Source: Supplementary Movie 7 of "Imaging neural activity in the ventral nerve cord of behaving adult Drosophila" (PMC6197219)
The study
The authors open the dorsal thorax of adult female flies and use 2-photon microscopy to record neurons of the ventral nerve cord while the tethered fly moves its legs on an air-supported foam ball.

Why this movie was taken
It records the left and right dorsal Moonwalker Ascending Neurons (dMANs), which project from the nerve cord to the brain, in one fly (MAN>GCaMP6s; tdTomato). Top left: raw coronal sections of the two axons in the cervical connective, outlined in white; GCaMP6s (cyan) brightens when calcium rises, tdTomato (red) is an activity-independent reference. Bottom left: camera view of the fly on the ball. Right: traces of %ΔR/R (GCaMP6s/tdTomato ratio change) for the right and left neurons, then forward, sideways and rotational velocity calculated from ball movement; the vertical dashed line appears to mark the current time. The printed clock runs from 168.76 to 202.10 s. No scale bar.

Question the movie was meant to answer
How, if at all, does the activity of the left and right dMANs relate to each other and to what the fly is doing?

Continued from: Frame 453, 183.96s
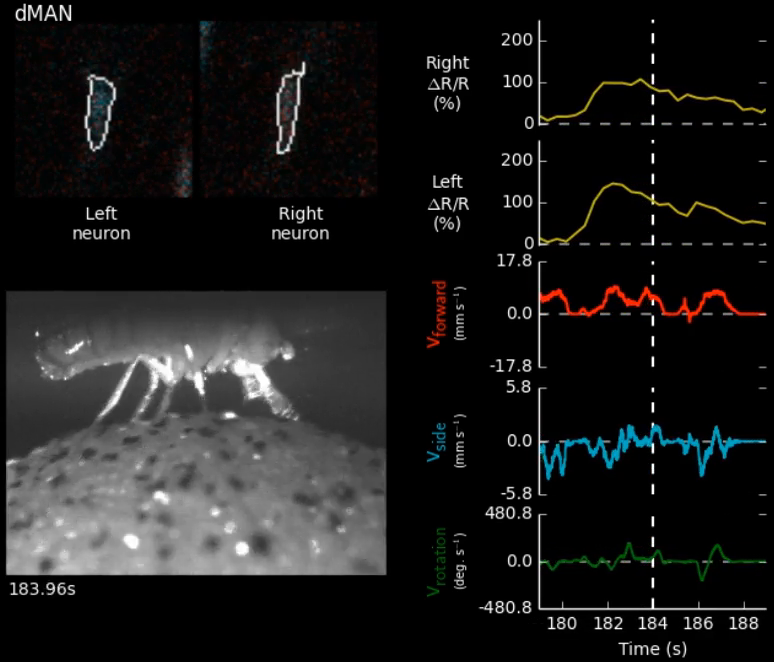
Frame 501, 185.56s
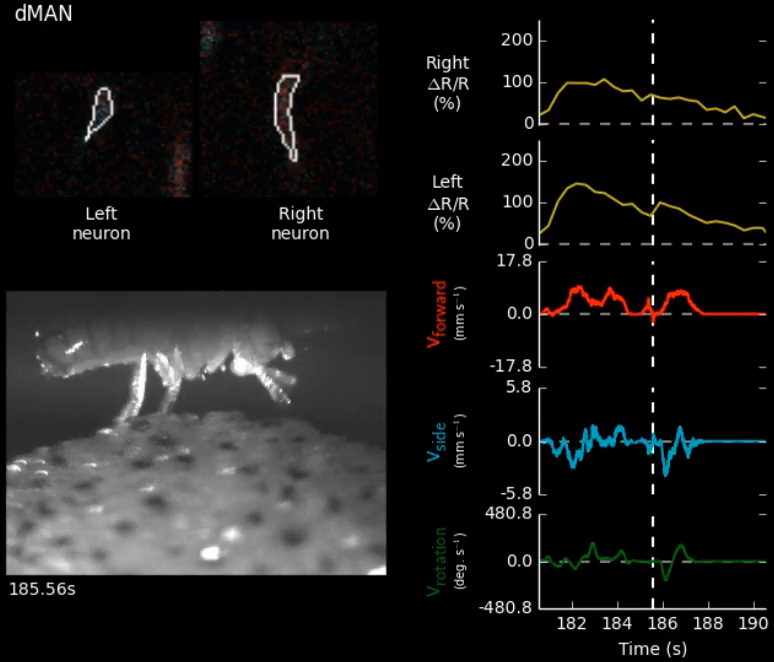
Both dMANs keep losing calcium as the nerve cord's leg circuits take the fly from walking into quiet stance, then into an abrupt change of movement. A foreleg is still being placed as forward travel ends near 184.5 s, and the legs are motionless only from about 184.8 to 185.2 s. The left ratio falls from about 105% toward 70% and its GCaMP6s fades. The right falls from about 85% to 60%, then regains about 10%, within earlier fluctuation. Stance with little leg movement therefore still does not re-excite either cell.

Forward speed then jumps briefly to about 5 mm/s and reverses to about −2 mm/s by 185.56 s, with the hind legs drawn in and the forelegs reaching ahead off the ball. The left's rebound starts from this moment. The leg posture resembles that of the first event, but the tip of the abdomen draws up instead of pushing down, so this is only part of the earlier movement and may explain why only the left cell responds clearly. Backward motion could contribute, but the large event began without a clear reversal.

The newly plotted trace extends the later pause to beyond 190 s as the right falls below 20% and the left to about 30%, strengthening the case against pause duration alone.

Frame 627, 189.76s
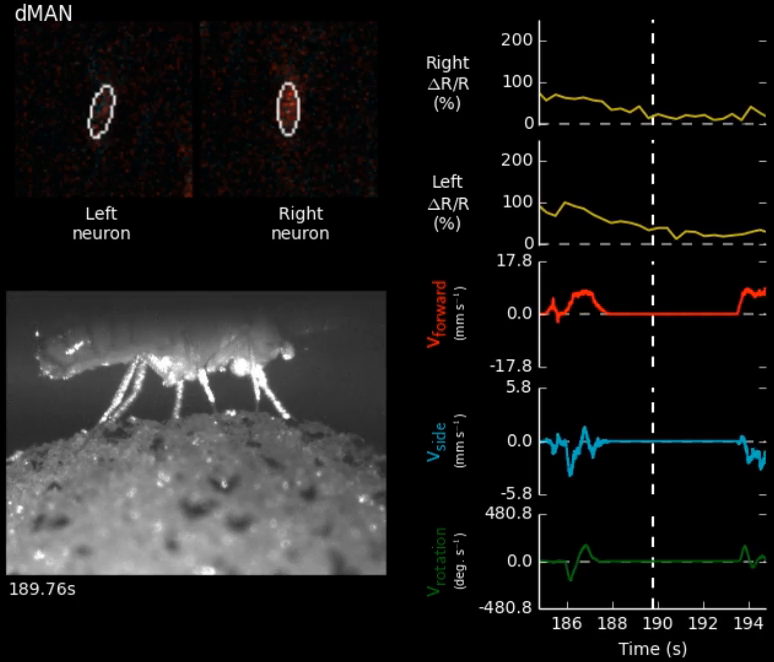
Both dMANs return towards baseline as the nerve cord's leg circuits shift from a short walk to quiet stance. The left completes its rebound to about 100% by 185.9 s, just after the brief reversal, then falls to about 55% by 187.9 s and 35% by 189.76 s. The right stays near 60% until about 187 s, then drops to about 20%, and by the end both axons show mainly tdTomato. The left declines smoothly through forward walking, two opposite turns and the stop, as expected if firing has tapered and calcium and indicator are clearing, whatever the legs do.

The legs hold the same planted stance from 187.70 s onward, and the abdomen is still. The newly plotted trace extends this stillness to about 193.5 s without a large rise, so a pause over five times longer than the earlier one fails to recruit either cell. The right climbs briefly to about 40% after walking restarts, slightly above its range before the first event, so a weak walking-linked response is possible but unproven. An active change of leg and abdomen posture without forward travel remains the better candidate for the large event.

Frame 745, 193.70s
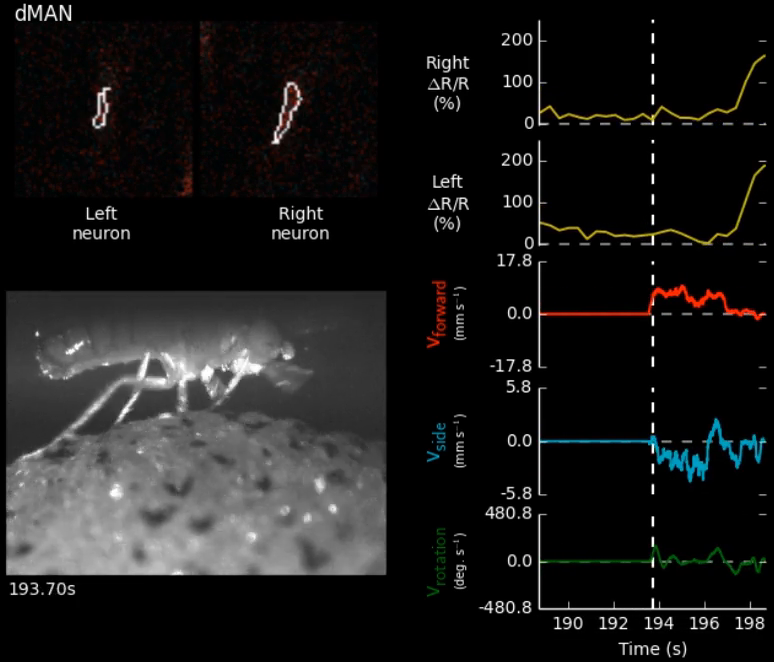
Both dMANs remain near baseline as the nerve cord's leg circuits break a long quiet stance and restart forward walking. The legs hold the same posture through 193.03 s. By 193.70 s one hind leg is stretched far back, the forelegs are off the ball and forward speed has jumped to about 7 mm/s. The left ratio stays near 25% and the right near 10–20%, so neither nearly six seconds of standing nor this abrupt start recruits the cells.

The newly plotted trace brings a second shared event, larger than the first. Forward speed collapses near 197 s, and from about 197.4 s both ratios climb steeply, to about 190% on the left and 165% on the right by 198.7 s. The closely matched timing strengthens the case for common input or coupling. The ball keeps making small sideways and rotational movements meanwhile, unlike in quiet pauses, which fits active leg movement without sustained forward travel. A slight backward movement comes only after the rise begins, so it probably did not trigger it.

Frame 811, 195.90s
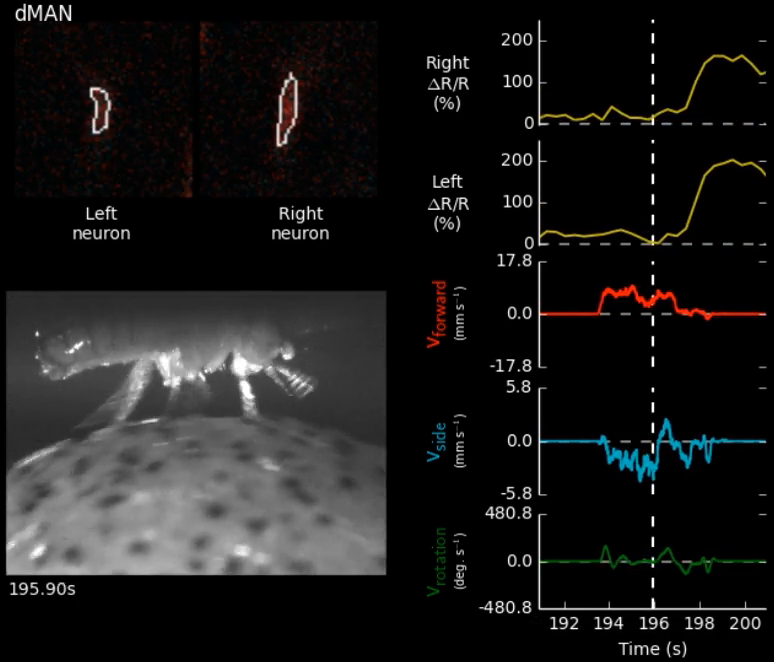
The nerve cord's stepping circuits keep the fly in a forward walk that slows and drifts sideways, and neither dMAN is strongly recruited before the second shared event. Forward speed reaches about 9 mm/s, then falls to about 4 mm/s near 195.6 s, while sideways velocity grows to about −4 mm/s with little rotation. The forelegs keep swinging ahead and the hind legs sweeping back. The right rises briefly to about 40% near 194.1 s, slightly above its earlier baseline range, and the left to about 35% soon after. Walking onset may therefore excite the pair weakly, but the rise fades while walking continues and could still be noise. The left then sinks to nearly 0%, perhaps from reduced firing, though a faint axon makes this ratio noisy.

The newly plotted trace shows both cells holding high calcium together: the left crests near 200% at about 199.4 s and the right stays near 160% until about 200 s, before both decline. The ball is nearly motionless from about 199 s, so the plateau needs no ball movement. Continued spiking probably sustains it, alongside slow GCaMP6s decay; leg or body movements that leave the ball still could be involved.

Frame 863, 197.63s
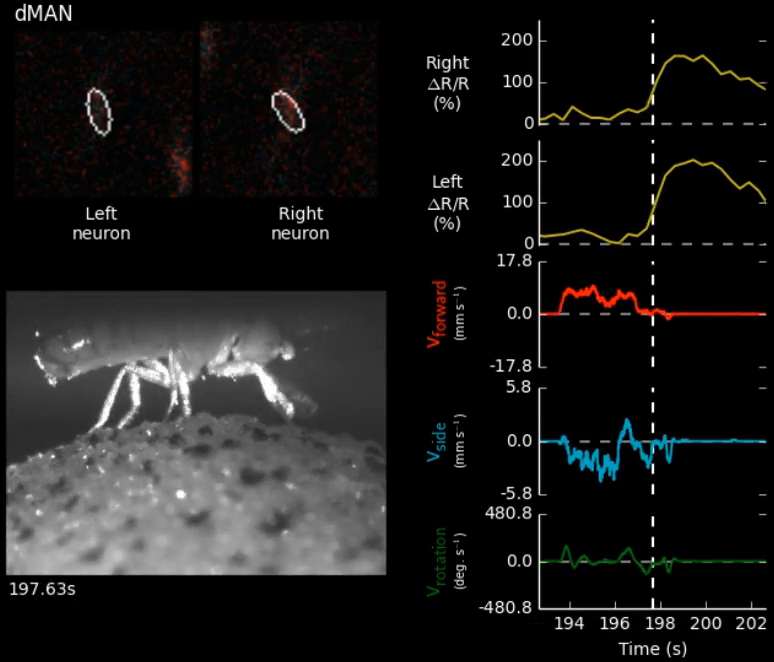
Both dMANs enter their second shared calcium rise as the nerve cord's motor circuits switch the fly from walking to a combined leg and abdomen movement with almost no forward travel. Forward speed briefly recovers to about 7 mm/s, drops to roughly 1 mm/s by 197.0 s and nears zero by 197.63 s. By 197.50 s the hind legs are drawn in and both forelegs are planted well ahead, and from about 197.4 s the tip of the abdomen pushes downward. The same combination accompanied the first event and no other stop, so a shared postural motor program, perhaps pushing against the ball, gains support as the behaviour linked to these cells.

Both ratios climb from about 30% to 80%, mostly after 197.4 s. The movement and the rise start within about one ratio sample of each other, so it is unclear whether the cells report the action or a command that precedes it. Onset coincides with a turn near −130° per second, but larger turns left both cells quiet. GCaMP6s is not yet obvious in either axon, and the changing outlines leave early size uncertain.

In the newly plotted trace, the left falls to about 105% and the right to about 85% by 202.6 s while the ball stays nearly still. Calcium can therefore decline without walking resuming.

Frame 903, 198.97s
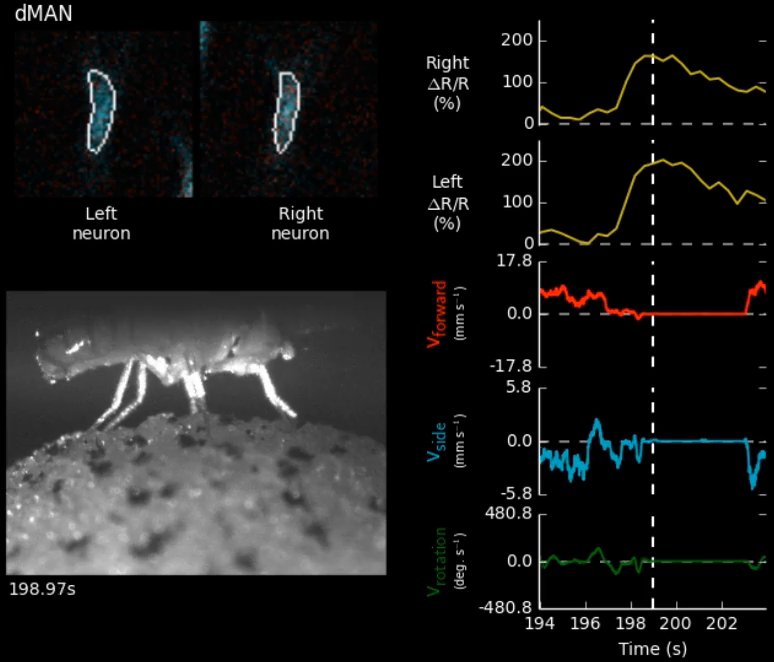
Both dMANs reach their second, larger calcium peak as the fly completes its leg and abdomen movement and settles into stance. The left ratio climbs from about 80% to 195% and the right to about 165%, and GCaMP6s is obvious in both axons by 198.30 s, confirming the shared response.

The body stays busy during the steep climb. The tip of the abdomen extends downward, furthest near 198.1 s and more than twice as far as in the first event, then largely retracts by 198.9 s. Meanwhile the forelegs move from reaching ahead to close beneath the body by 198.10 s, and the middle and hind legs change position, with little net travel. The larger abdominal movement goes with the larger calcium rise, but two events cannot show that one scales with the other. A slight reversal near 198.4 s follows most of the rise, so backward walking is not its trigger. By about 198.8 s the legs are planted and both signals are levelling, as expected if drive came with the active movement.

In the newly plotted trace, small shared bumps peak near 203.1 s as forward walking restarts, too small to establish renewed drive.

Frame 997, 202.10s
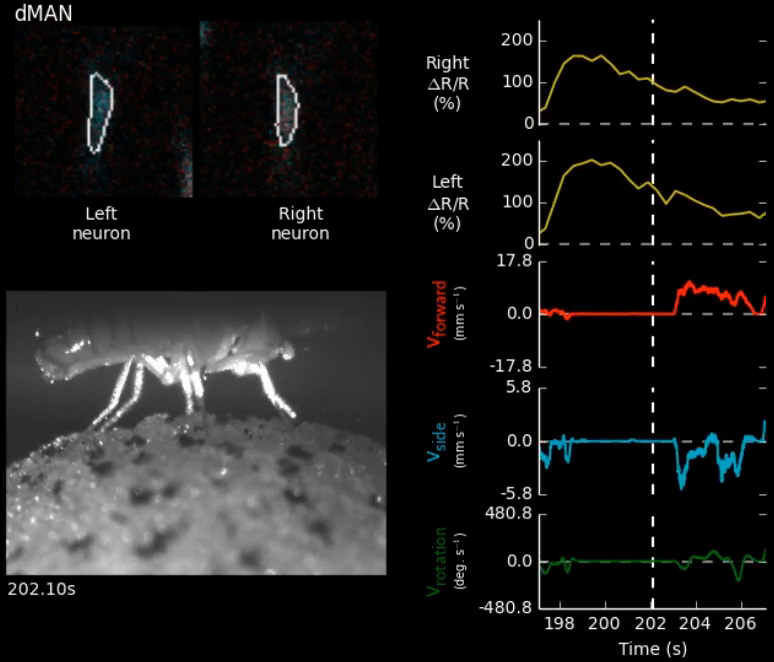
Both dMANs hold their second peak for a while and then slowly lose calcium together, although the fly is already in quiet stance. The legs stay planted throughout, the ball is almost motionless and the abdomen has largely returned to its resting shape, yet the left ratio stays near 190-200% and the right near 150-165% until just after 200 s. High calcium therefore outlasts the visible leg and abdomen movement by more than a second. Persistent firing would explain this, but slow calcium clearance or an indicator close to saturation could also stretch the plateau.

By 202.10 s the left has fallen to about 140% and the right to about 100%, and GCaMP6s dims in both axons while remaining visible, probably through tapering spiking and indicator decay. The tip of the abdomen dips slightly again from about 201.8 s. The left pauses in its fall by about 10% at this time and the right does not clearly respond, too little to link them.

In the newly plotted trace, both decline further through walking, then level near 70% and 55% despite a turn and stop. Across the movie, the pair's large events are shared and follow neither speed, turning nor quiet stance; each accompanies a combined leg and abdomen movement with almost no forward travel.

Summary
The two dorsal Moonwalker Ascending Neurons carry signals from the ventral nerve cord, home of the leg motor circuits, to the brain. The GCaMP6s/tdTomato ratio reports their axonal calcium, a delayed proxy for spiking. From 168.76 to about 180 s both cells stayed near baseline through quiet stance, walking at up to about 10 mm/s, turns both ways and a brief halt near 177.5 s. After forward travel stopped near 180.3 s, the hind legs were drawn in, the forelegs reached ahead, the tip of the abdomen pushed downward (about 181.0 to 181.8 s) and both cells rose together. The left peaked near 145% at 182.2 s and the right near 100%, as walking resumed. After a small, mainly left rebound at 185.9 s, both declined towards baseline by about 190 s and stayed low through quiet stance until 193.5 s. From about 197.4 s, with forward travel nearly stopped, the same leg and abdomen movement returned, larger in the abdomen, and both rose again, to about 200% and 165%. The high signal lasted until just after 200 s although the legs were still from about 198.8 s, then fell to about 140% and 100% by 202.10 s.

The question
Partly answered. The left and right dMANs rise together in both large events, though their peaks and decays differ; frames at 181.83, 198.97 and 202.10 s and the traces show this. Neither cell consistently follows walking, turning or standing: both stay low during walking at 175.36 s and during the long pause around 189.76 s. Both events coincide with a combined movement, hind legs drawn in, forelegs ahead and abdomen tip pushed down, with almost no forward travel (180.96 to 181.83 s and 197.63 to 198.97 s), and this is the best visible correlate. Later recordings found moonwalker ascending neurons active during ball pushing and backward walking (PMC10076225); pushing could fit here, but force is not measured and backward walking does not precede either event. Two events in one fly, ratio samples about 0.4 s apart and one side view cannot establish whether the cells report the movement, its command or a state behind both.

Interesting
First, the abdomen takes part in both large events. Its tip pushes down when calcium rises, more than twice as far in the second, larger event, and stays in place or draws up during walking, the 177.5 s halt and the 185.6 s reversal. The pair may report a whole-body postural action, not only leg state. In the study's companion movie of nine dMAN events (Supplementary Movie 8), one fly also lowers its abdomen tip in at least two events, but the other two flies do not obviously do so, so the abdomen is probably not required. Confidence is moderate for the coincidence, low for its meaning. Tracking legs and abdomen over many events would test which part predicts calcium.

Second, the second plateau outlasts visible leg movement by more than a second. This could mean persistent firing, slow calcium clearance or near-saturated indicator. I am fairly sure of the mismatch, not its cause. Electrophysiology or a faster indicator during filmed movements would separate them.

Third, the left cell rebounds from about 70% to 100% near 185.9 s while the right changes little, just as the hind legs are drawn in and the ball briefly reverses. The pair may share strong input yet receive some side-specific drive. Confidence is low: this is one small event. Recording more reversals with leg tracking on both sides would test it.

